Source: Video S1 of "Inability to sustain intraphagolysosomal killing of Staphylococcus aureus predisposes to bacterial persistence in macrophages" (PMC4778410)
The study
The authors challenge cultured macrophages, mainly the human monocytic line THP-1 differentiated with PMA, with S. aureus and ask how the cells take up and handle the bacteria, and what becomes of both over hours to days.

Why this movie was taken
To follow macrophages and bacteria live, late after infection. Macrophages (most likely differentiated THP-1) were given S. aureus Newman expressing GFP at 5 bacteria per cell for 6 h. Extracellular bacteria were then killed with lysostaphin, and cells were kept in fresh medium with or without more lysostaphin; this file is probably the culture without it, but it is not labelled. Single panel: grey is transmitted light (DIC), showing the cells; green is GFP, marking bacteria. 20x objective, 37 °C. The methods give imaging from 52 to 72 h after infection, one frame every 10 min, but the number of distinct frames does not match this, so the interval and end time are unsure. No clock or scale bar.

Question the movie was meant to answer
What happens over time to the GFP-labelled bacteria and to the macrophages in the culture, and where are the bacteria found?

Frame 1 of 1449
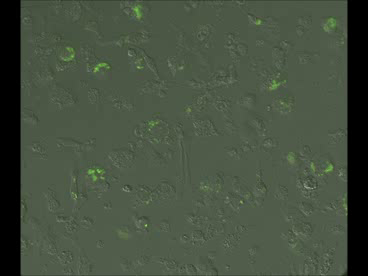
These are PMA-differentiated macrophages, probably THP-1, in a contest with S. aureus they were fed days ago. A macrophage normally engulfs a coccus into a phagosome, which acidifies, fuses with lysosomes and attacks the bacterium with oxidants, hydrolases and antimicrobial peptides. S. aureus resists much of this, and in other studies it persists or multiplies in phagolysosomes, or damages the host with pore-forming toxins. Because lysostaphin killed the extracellular bacteria after uptake, later growth should be seeded mainly by survivors sheltered inside cells. The movie tests whether that reservoir is cleared, held, or released by dying hosts.

At the start the infection is patchy and cell-associated. Most macrophages are adherent, granular and spread or spindle-shaped, with no detectable GFP, so they either took up few bacteria or have destroyed them. A minority carry a heavy load: GFP-bearing bacteria form several bright clumps in one cell, and crescents or partial rings in others, probably packed around a nucleus or large vacuole. Fainter, diffuse signal in a few cells could be degraded bacteria, GFP dimmed by acid, or bacteria out of focus. The medium between cells shows no obvious bacterial growth. A few small, rounded cells may be dying, but one frame cannot establish that, nor whether the GFP-positive bacteria are alive or dividing.

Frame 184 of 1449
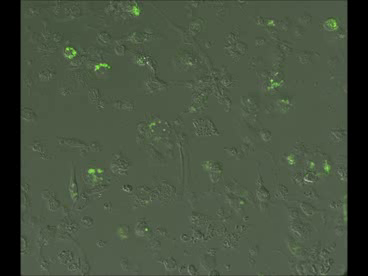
The macrophages are holding their bacteria rather than clearing or releasing them: GFP stays with the same few heavily loaded hosts, and the medium still shows no spreading growth. Free S. aureus in rich medium can double in about half an hour, so this suggests confinement, although the uncertain frame interval prevents a rate estimate.

Inside hosts, the bacterial clusters rearrange modestly. One crescent has tightened into a compact ring, and a many-clumped load is now dominated by two bright masses. Phagosome movement or fusion, host contraction or slow replication could each do this; sharper focus also changes brightness, so brighter GFP alone is not evidence of growth.

Many GFP-negative macrophages remain alive and motile, shifting and changing shape. Beside one infected cell, a spindle-shaped neighbour has shortened and moved away, leaving a thin tether, while the infected cell's GFP has faded and refractile granules have appeared. This could be bacterial degradation or early host injury, but no host clearly bursts.

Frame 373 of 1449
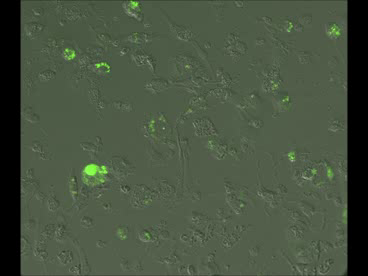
Bacterial containment is now failing inside one macrophage. In the host with two dominant masses, the load stays flat or slightly dim at first. One mass then rounds up, brightens and swells steadily into a smooth sphere, while a second mass beneath it also brightens. The ring- and crescent-loaded hosts do not brighten this way, so a focus or exposure change is unlikely. Live S. aureus are probably replicating inside a phagosome, whose membrane would give the growing colony its smooth, round outline. Fusion of neighbouring phagosomes could contribute.

Most recently, the lower compact mass has given way to granular GFP filling much of the host, which is now rounded. Probably that vacuole ruptured and bacteria entered the cytosol, as reported for human macrophages (PMC2169301), but other work places growth in the phagolysosome (PMC6299164) and no membrane is visible here. The signal still ends at the cell's edge, so the bacteria have not visibly escaped.

Other hosts go the opposite way. The macrophage with refractile granules loses all detectable GFP, and one with scattered bright specks fades to a trace, while the ring and crescent loads persist. Killing and digestion of bacteria would do this, although acid-quenched GFP or a move out of focus would look similar. Outgrowth is therefore one host's failure, not a synchronous response.

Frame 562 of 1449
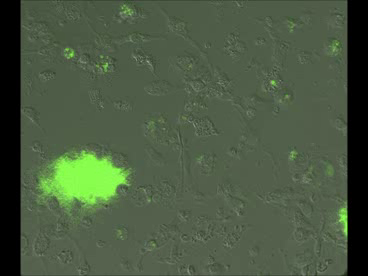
The infection has broken out: one macrophage filled with S. aureus, burst, and seeded a growing extracellular colony. Granular GFP first fills in around the bright vacuole until the whole rounded host is a smooth, saturated sphere, which supports bacterial replication through the cytosol, probably bounded at the end only by the plasma membrane. That membrane holds while the sphere enlarges slightly, then fails abruptly, scattering bacteria mostly to one side around a dense core. Pore-forming leukocidins, alpha-toxin or phenol-soluble modulins are likely agents, though pressure from the packed bacteria could contribute.

After release, the loose halo thickens and merges with the core, so bacteria are multiplying in the medium, which fits a culture without lysostaphin. Neighbouring macrophages at the margin are overgrown or skirted without visibly containing it; their uptake cannot be judged beneath the saturated GFP.

A second ragged focus now brightens at the field edge, exactly where a GFP-bearing load, partly cut off by that edge, has lain since the start. A second host is probably failing there, though no burst is seen. In the speckled host that had nearly lost its GFP, one point brightens into a small compact cluster, probably regrowth of a few survivors. Other hosts keep limited loads; in one, the crescent has dispersed into clumps.

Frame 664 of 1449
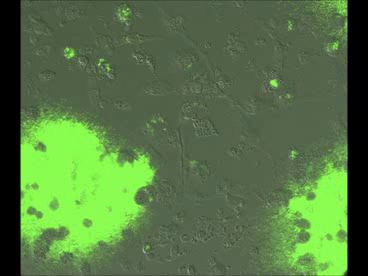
Extracellular growth now dominates the culture: the burst-derived S. aureus colony expands steadily outward, the colony at the field edge grows even faster in proportion, and loose bacteria from a third source enter at a far corner late on. S. aureus cannot swim, so the dense fronts probably advance by division and pushing, while the grainy halos are cells drifting and settling ahead. The edge colony probably came from the infected host already lying there; the corner bacteria have no visible source.

Macrophages fail to stop the fronts. As they are overrun, many remain as round, GFP-poor voids inside the colony, which clarifies the earlier uncertainty: bacteria grow around these cells rather than filling them. Their compact, rounded form suggests toxin injury or death, probably from leukocidins or alpha-toxin, but no viability marker confirms this.

Ahead of the fronts, several infected hosts still confine their bacteria, but in one the compact cluster enlarges several-fold and saturates while the ring-like load hardly changes in extent. Bacteria are probably multiplying inside this second host, still as one tight packet. A brief GFP dip affects the whole field, so it is not bacterial killing.

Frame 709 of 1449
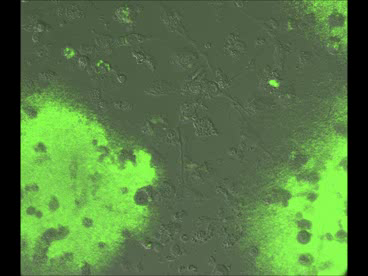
The extracellular S. aureus keep spreading, but the oldest colony no longer looks uniform. Faint GFP-poor streaks in its centre widen, then much of the interior drops out of saturation while a lobe at its edge and the core of the younger colony stay saturated. The streaks lie where the burst host and its spindle-shaped neighbour sat, so they are probably those cells' buried remains. Part of the wider drop is an imaging change, since confined loads dim at the same step, but its unevenness could also reflect a real gradient. Dense central bacteria may exhaust oxygen and glucose and acidify their surroundings, which would slow growth and weaken GFP, whose chromophore needs oxygen to mature. A thinner bacterial layer could also explain it; killing is not shown.

The margins still advance, and the younger colony's loose halo thickens fastest. It now envelops a lightly infected macrophage, and the corner colony reaches another, so confined and free bacteria are becoming inseparable there. Farther ahead, most macrophages remain in place, though a few look rounder. The compact cluster holds its full size and its bright core strengthens even as other confined loads dim, which supports continued growth inside that host.

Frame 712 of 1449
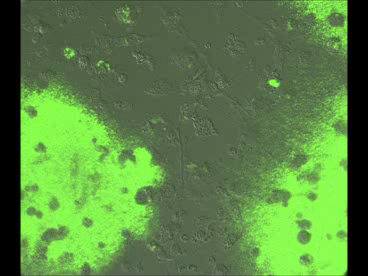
The younger S. aureus colony is now the fastest-growing part of the system. From one image to the next, its grainy halo fills in along the inner margin while fresh loose bacteria extend ahead, thinly bridging toward the corner colony and approaching the macrophage with the compact cluster. Division of bacteria already settled in the halo, plus drift of new ones, would produce this thickening from behind, though GFP brightens somewhat across the field at the same step and must account for part of it. The older colony's margin advances less.

The older colony's interior has largely returned to saturation, so most of its earlier drop was probably an imaging change, which weakens my oxygen and nutrient explanation. The central GFP-poor streaks persist, as buried host remains would.

Overrun macrophages still appear as GFP-poor voids, now more sharply outlined as bacteria pack around them. They have therefore neither filled with bacteria nor visibly disintegrated, though whether they are alive is unknown. Ahead of the fronts, the ring and crescent loads brighten only slightly. The compact cluster looks larger, but one brighter image cannot show how much of that is growth.

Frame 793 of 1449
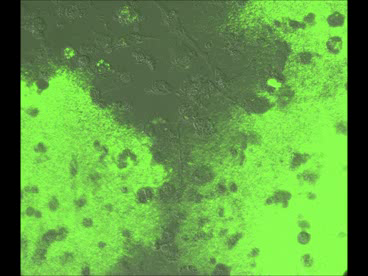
The free S. aureus are merging into one continuous layer. The younger colony has joined the corner colony along the field edge and pushed far toward the older one, leaving a narrow, thinly seeded strip between them. Its front keeps filling from behind: scattered bacteria settle among macrophages, then multiply until only the host bodies remain GFP-poor.

The older colony advances much more slowly, and its interior turns grainier late on while the younger core stays saturated. Confined loads also dim slightly at the end, so imaging contributes, but the difference revives the possibility of slower growth, oxygen-limited GFP or bacterial thinning and dispersal. One of the central streaks has sharpened into a narrow oval body and the rest have mostly closed, so they were host remains rather than an expanding zone of killing.

Near the macrophage with the compact cluster, the front is scalloped around GFP-poor patches. Spread macrophages there probably exclude bacteria physically; local uptake is possible but unseen. The cluster has grown well beyond its earlier size into a two-lobed mass, faster than the ring and crescent loads brighten, so intracellular growth continues in that host without visible release. Free bacteria now press against it. Overrun macrophages still persist as voids, without visible bursting, their viability unknown.

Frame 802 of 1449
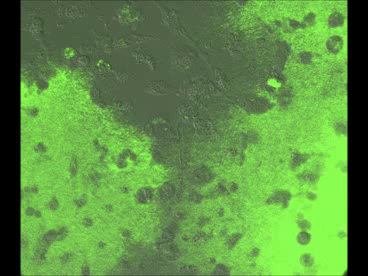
The free S. aureus hold their ground while their GFP signal falls. The older colony loses most of its remaining saturation and becomes an even, grainy layer, and the younger colony's saturated core shrinks toward the field edge, yet neither front retreats. This is therefore not visible clearance or wholesale detachment. An earlier drop of this kind largely reversed, so part is probably an imaging change. The small confined loads dim much less, however, which keeps oxygen or nutrient limitation in the crowded layer plausible; bacterial thinning could also contribute. Dimming of the younger colony too argues against an effect of the older colony's age alone.

The corner colony's halo fills in slightly among macrophages ahead of it. The compact cluster remains saturated without clear growth. Overrun macrophages keep their positions and outlines as GFP-poor voids, whereas some uninvaded cells ahead still change shape, one lengthening into a spindle, so macrophages there remain active.

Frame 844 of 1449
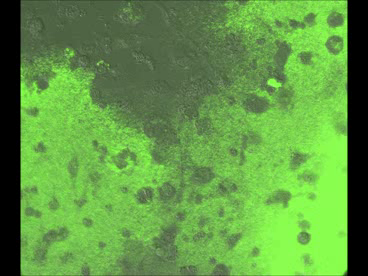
The free S. aureus are closing around the last uninvaded macrophages. The younger colony advances most: its sparse fringe thickens steadily, fills much of the strip separating it from the older colony, and surrounds the macrophage with the compact cluster. Continued division of bacteria already settled there, with some drift ahead, probably explains this. The older colony's signal holds rather than falling further, so the earlier dimming was not progressive loss of bacteria.

Newly reached macrophages turn into GFP-poor voids as bacteria pack around them, again without visible bursting. Within the younger colony's saturated core, however, a few older voids shrink or fade, so bacteria may be covering those hosts or the hosts may be breaking down.

The older colony's grainy fringe now reaches the ring- and crescent-loaded macrophages. Both loads look dimmer and less distinct, through dispersal, degradation or defocus; bacterial release is not visible. The compact cluster remains stable. Ahead, the spindle-shaped macrophage is no longer distinct, possibly having retracted or flattened, but its death is not shown.

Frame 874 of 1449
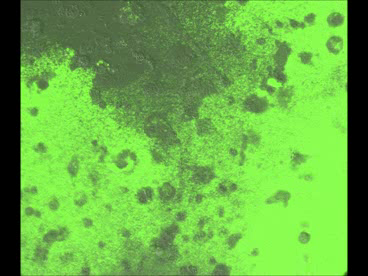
The free S. aureus are now seeding the last open ground, mainly from between the two merging colonies. Thinly scattered bacteria spread steadily among the remaining uninvaded macrophages, several of which lose their clear outlines, while the sparse strip separating the colonies fills in. Drift and settling probably put bacteria ahead of the front, and division then thickens the layer. The older colony's outer edge moves little.

In the younger colony's saturated core, small GFP-poor voids fade and one elongated macrophage loses its thin process, while thicker, rounded hosts persist. Bacteria are probably covering thin cell parts first, though retraction or breakdown of dead hosts is possible.

The older colony regains much of its saturation, abruptly at the end as the grain sharpens, so focus or exposure probably contributes. This recovery argues against lasting bacterial loss and again weakens oxygen or nutrient limitation as the main cause of the earlier dimming. Confined loads, including the compact cluster, show no clear growth, so expansion remains extracellular.

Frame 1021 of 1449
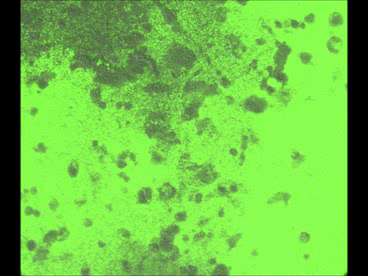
The free S. aureus have taken the last open ground, leaving no bacteria-free refuge for the macrophages. Thinly scattered cells thicken into a granular carpet across the whole gap at once, reaching its far corner last, while the older colony's edge beside it hardly moves. This fits division of bacteria already settled there better than an advancing front. The older colony's interior also returns largely to saturation, so the earlier dimming did not mark lasting loss.

As bacteria pack around them, the last macrophages appear as sharp GFP-poor patches that then barely move or change shape, unlike the active cells seen earlier. Toxin injury or death is likely, but crowding could also hold them still. None visibly fills with bacteria or bursts. Within the older colony, however, the narrow oval body near the first burst slowly widens into a dark oval. A dying host swelling as water enters through a damaged membrane is the likeliest cause.

Small confined loads in one macrophage group stay punctate without clear growth, whereas the ring-like load and compact cluster are becoming inseparable from surrounding bacteria. In the younger colony's core, an elongated host thins and fades further, through bacterial covering or breakdown.

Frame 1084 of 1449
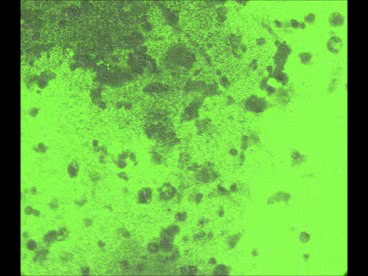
The culture has nearly reached a standstill: free S. aureus occupy all the ground between macrophages, and the layer gains little density. Even the last-colonised region stays a sparser granular carpet. Nutrient depletion and acid may be pushing the bacteria into stationary phase, though saturated GFP would hide further growth elsewhere.

GFP falls across most of the layer and then largely recovers, without its borders moving. That reversal argues for a focus or exposure change rather than killing and regrowth.

The dip also unmasks what saturation had hidden. Faint small macrophages and thin processes reappear in the younger colony's core, so the fading I partly attributed to host breakdown was largely bacterial glare or cover. Two dense bacterial masses among macrophages, one probably the compact cluster, also stay bright as their surroundings dim, so they persist as distinct packed loads, although confinement inside hosts can no longer be confirmed.

The macrophages neither migrate nor visibly burst, strengthening the case for death or severe injury, without proving it.

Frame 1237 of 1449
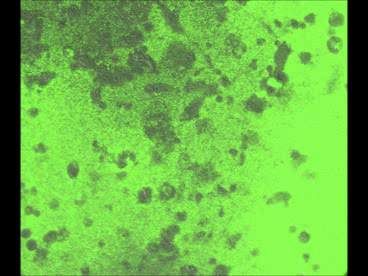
The culture reaches its plateau: free S. aureus keep all the ground they took and macrophages stay where they were overrun. The sparse carpet gains a little density early and then holds, never matching its neighbours, which fits bacteria entering stationary phase as nutrients run down and acid builds up, though neither was measured.

Late in the interval GFP drops across the older colony, which turns grainier, while the younger colony's core stays saturated and no border retreats. Reversible dips like this came before, so focus or exposure is the likelier cause than bacterial death. The bright mass wedged between macrophages persists without visible growth.

Large macrophages keep their outlines, and a spindle-shaped one becomes clearer without moving, but some overrun cells or their remnants are swelling. Two smooth, round GFP-poor bodies at the older colony's outer margin enlarge in place, one of them from a faint spot, and the oval body near the first burst keeps widening. All grow while the surrounding GFP is steady, so dimmer bacteria alone cannot explain it. Water entering through toxin-damaged membranes is a likely cause. Fainter bodies that become visible in the younger colony with the late drop may only be unmasked.

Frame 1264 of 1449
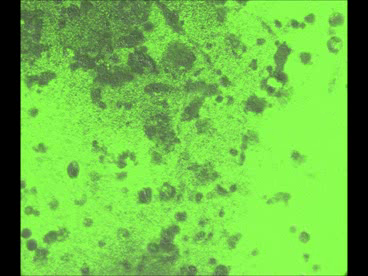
The culture stays on its plateau: free S. aureus gain no ground, the last-colonised carpet stays sparse, and overrun macrophages neither move nor visibly break apart. GFP dims further across most of the layer, then returns abruptly with sharper grain while every bacterial border stays put. A dense population near stationary phase could not plausibly die and regrow this way, so focus or exposure explains the swing.

The dip again shows where bacteria are most densely packed. The mass wedged between macrophages and a second, crescent-shaped one against a rounded host stay bright as their surroundings dim. Both loads therefore persist, though whether they lie inside hosts or against them remains unresolved.

In the younger colony's core, faint bodies and thin host processes appear during the dip and fade when GFP returns, so those were unmasked rather than new. The swollen round bodies at the older colony's margin and the dark oval near the first burst behave differently: they keep their size and sharp edges once GFP is restored, as real cell bodies would. The macrophages' continued stillness fits death or severe injury, without proving it.

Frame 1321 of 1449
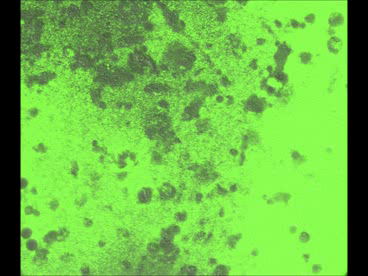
The bacterial layer remains on its plateau, but one overrun macrophage body in the older colony finally ruptures or collapses. Having widened gradually since it was first outlined near the original burst, its sharp oval loses more than half its area between one image and the next, early in the interval. Bacteria occupy the space, and a small, irregular GFP-poor remnant persists. Slow swelling followed by sudden collapse fits a toxin-damaged cell taking up water until its membrane gives way; pyroptotic macrophages likewise swell before they rupture (PMC6294780). GFP is equally bright on both sides of the step, so this is not just imaging, although a loosely attached body lifting away is not excluded. It qualifies my earlier view that overrun hosts stay intact, but most still do.

Other round bodies continue to enlarge at the older colony's margin, and a small dark body appears and grows between the large central hosts. Faint ones in the younger colony could simply be unmasked.

Free S. aureus gain no ground, the last-colonised carpet stays sparse, and the bright mass wedged between macrophages neither grows nor disperses, consistent with little further net growth.

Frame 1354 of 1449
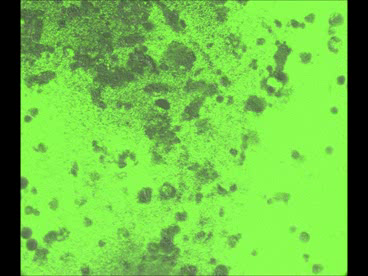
The bacterial plateau continues: free S. aureus gain no ground, and the last-colonised carpet stays sparse. GFP falls across most of the layer and then returns abruptly within unchanged borders, again best explained by focus or exposure. During the dip, the wedged mass and the crescent against a host still stand out as dense loads, with no visible growth or release.

Several overrun cells or their remnants are swelling. Small round bodies emerge at the younger colony's outer edge and beside another body at the opposite margin; they become distinct during the dip but stay visible once GFP recovers, so they are not simply unmasked. Between the large central hosts, a small irregular body grows in place into a sharp, dark oval about twice its earlier area. Blebs or dying cells filling with water would expand this way without moving, and the same kind of slow swelling preceded the recent collapse in the older colony. Settling of detached cells is less likely for the oval, which enlarges step by step, but cannot be excluded for the smaller bodies. The large hosts remain still and mostly intact.

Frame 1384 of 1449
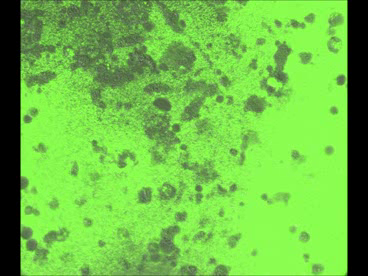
Overrun macrophages or their remnants go on swelling in a bacterial layer that has stopped expanding. The dark oval between the central hosts grows by more than half, and several small, round GFP-poor bodies emerge among the large hosts and enlarge from specks, while another begins to darken beside the elongated remnant in the younger colony. They persist as GFP recovers from a shallow dip within unchanged borders, so they are not merely unmasked. Their centres stay fixed while their edges move outward, which fits blebs or injured cells taking up water better than loose debris drifting in, though no membrane is labelled and no host is clearly seen to form one.

Free S. aureus gain no ground and the last-colonised carpet stays sparse, fitting a near-stationary population. The wedged bacterial mass neither grows nor disperses, and most large hosts remain still and recognisable, though their death is still unproven.

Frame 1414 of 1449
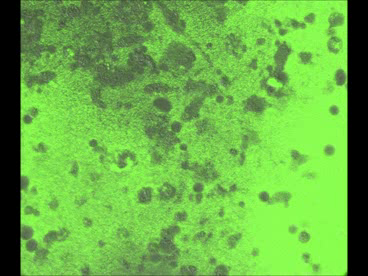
Several small round bodies keep swelling in place, which points to injured macrophages or their remnants ballooning rather than to loose debris sinking into the layer. The body attached to the elongated remnant in the younger colony expands from a speck within a few images, others beside the central hosts widen by about half, a body at the end of a chain of remains in the older colony also enlarges, and one at the field edge stretches into an oval. They stay larger after GFP returns, so brightness alone does not explain it. When a membrane is damaged by pores, water entry can inflate cells or blebs this way; leukocidins or alpha-toxin are likely causes here. Fainter bodies near a field corner only expand and shrink with the GFP dip, so those changes are optical.

GFP dips deeply and only partly recovers in the older colony, but the bacterial borders hold, so clearance is not shown. The wedged mass and the crescent against a host remain dense, and most large hosts stay still and recognisable.

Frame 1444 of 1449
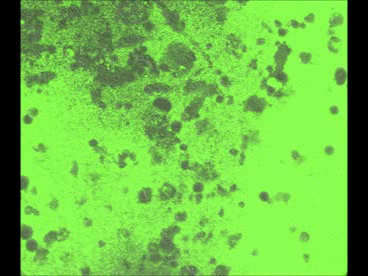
The culture ends on its plateau: free *S. aureus* keep their ground, and the macrophages lie as still, mostly recognisable remains among them. GFP climbs gradually until the older colony is largely saturated again, so its incomplete recovery earlier did not mark bacterial clearance. No border advances and the last-colonised carpet stays sparse, so focus or exposure explains this rise better than regrowth.

Swelling of the round bodies has largely levelled off. The one beside the elongated remnant and those among the central hosts hold their enlarged size although GFP is back to about its level before they expanded, so their growth was real and not an effect of dimmer surroundings. That strengthens the ballooning interpretation, while the cause of swelling remains untested. Fainter bodies and the elongated remnant itself shrink or fade as GFP rises, through bacterial glare or cover, though slow breakdown of dead hosts could add to it.

The wedged bacterial mass persists without visible growth, while the crescent blends into its saturated surroundings. Macrophage death remains likely but unproven without a viability marker.

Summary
Most macrophages confine or lose their *S. aureus*, but bacteria surviving in a few hosts outgrow them and reseed the medium, probably unopposed here without lysostaphin. Frame numbers stand in for time because the interval is uncertain. From frames 1 to 184, GFP stayed within a few loaded macrophages while uninfected-looking neighbours kept moving. By frame 373 one host had lost its GFP and another nearly so, while bacteria in a third had swollen into a smooth sphere, probably a phagosome. Between frames 484 and 493 that host burst, and its bacteria founded a colony.

A second colony grew by frame 562 where a loaded host already lay at the field edge, and a third, of unseen origin, entered by frame 664. They expanded, probably by division plus drifting and settling, and the younger two merged by frame 793. Meanwhile a compact cluster grew inside another host without visible release (frames 562 to 793). By frame 1021 bacteria occupied all open ground, with a sparser carpet in the last region. From frame 1084 to 1444 the layer gained no ground, probably nearing stationary phase, while reversible GFP swings mostly reflected imaging. Overrun macrophages became still, GFP-poor bodies; one swelled and collapsed, and round bodies ballooned among the others.

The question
The movie answers this partly. It clearly shows that the bacteria begin as cell-associated loads in a minority of macrophages (frames 1 and 184), grow through one host and escape when it bursts (between frames 373 and 562), then multiply mainly outside cells until they cover the culture (frames 709, 874 and 1021). Loads in other hosts faded, stayed limited or, in one, grew without release, so clearance, persistence and outgrowth probably coexist. Macrophages stop moving once overrun, and most remain as recognisable bodies (frames 1264 and 1444), but without a viability marker their death is likely rather than shown. The compartment before escape, how the edge host failed, the corner colony's origin and uptake beneath saturated GFP remain unresolved.

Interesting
First, hosts with similar loads had opposite fates (frames 184 to 793): two lost most of their GFP, one burst, and one that had faded to a trace then produced a compact cluster. Elsewhere only a minority of macrophages form such bacterial masses, often founded by a single survivor, before lysis (PMC9867732). Rare regrowth or a weaker phagosome in that cell could explain this. I am confident of the difference, not its cause. Single-cell tracking with a division reporter, a LAMP1 marker and a cytosol-exposure sensor would test it.

Second, overrun macrophages stay GFP-poor amid dense bacteria (frames 709 to 1444). Toxins may disable them before they can engulf more; extracellular leukocidin LukAB kills human monocytes (PMC4466499). Acid-quenched or degraded bacteria could also be dark. I am moderately sure. Leukocidin and alpha-toxin mutants, a viability dye and a pH-stable bacterial label in confocal sections would help.

Third, smooth GFP-poor bodies swell in place. One near the first burst widened from frame 793 to 1264 and collapsed in one image step soon after; others enlarged between frames 1084 and 1414 and kept their size when GFP recovered. Osmotic swelling precedes rupture in pyroptotic macrophages (PMC6294780), but blebs or another necrotic death would look alike. The enlargement is secure, its mechanism is not. Membrane and nuclear dyes, a viability dye and osmotic protection could separate these.

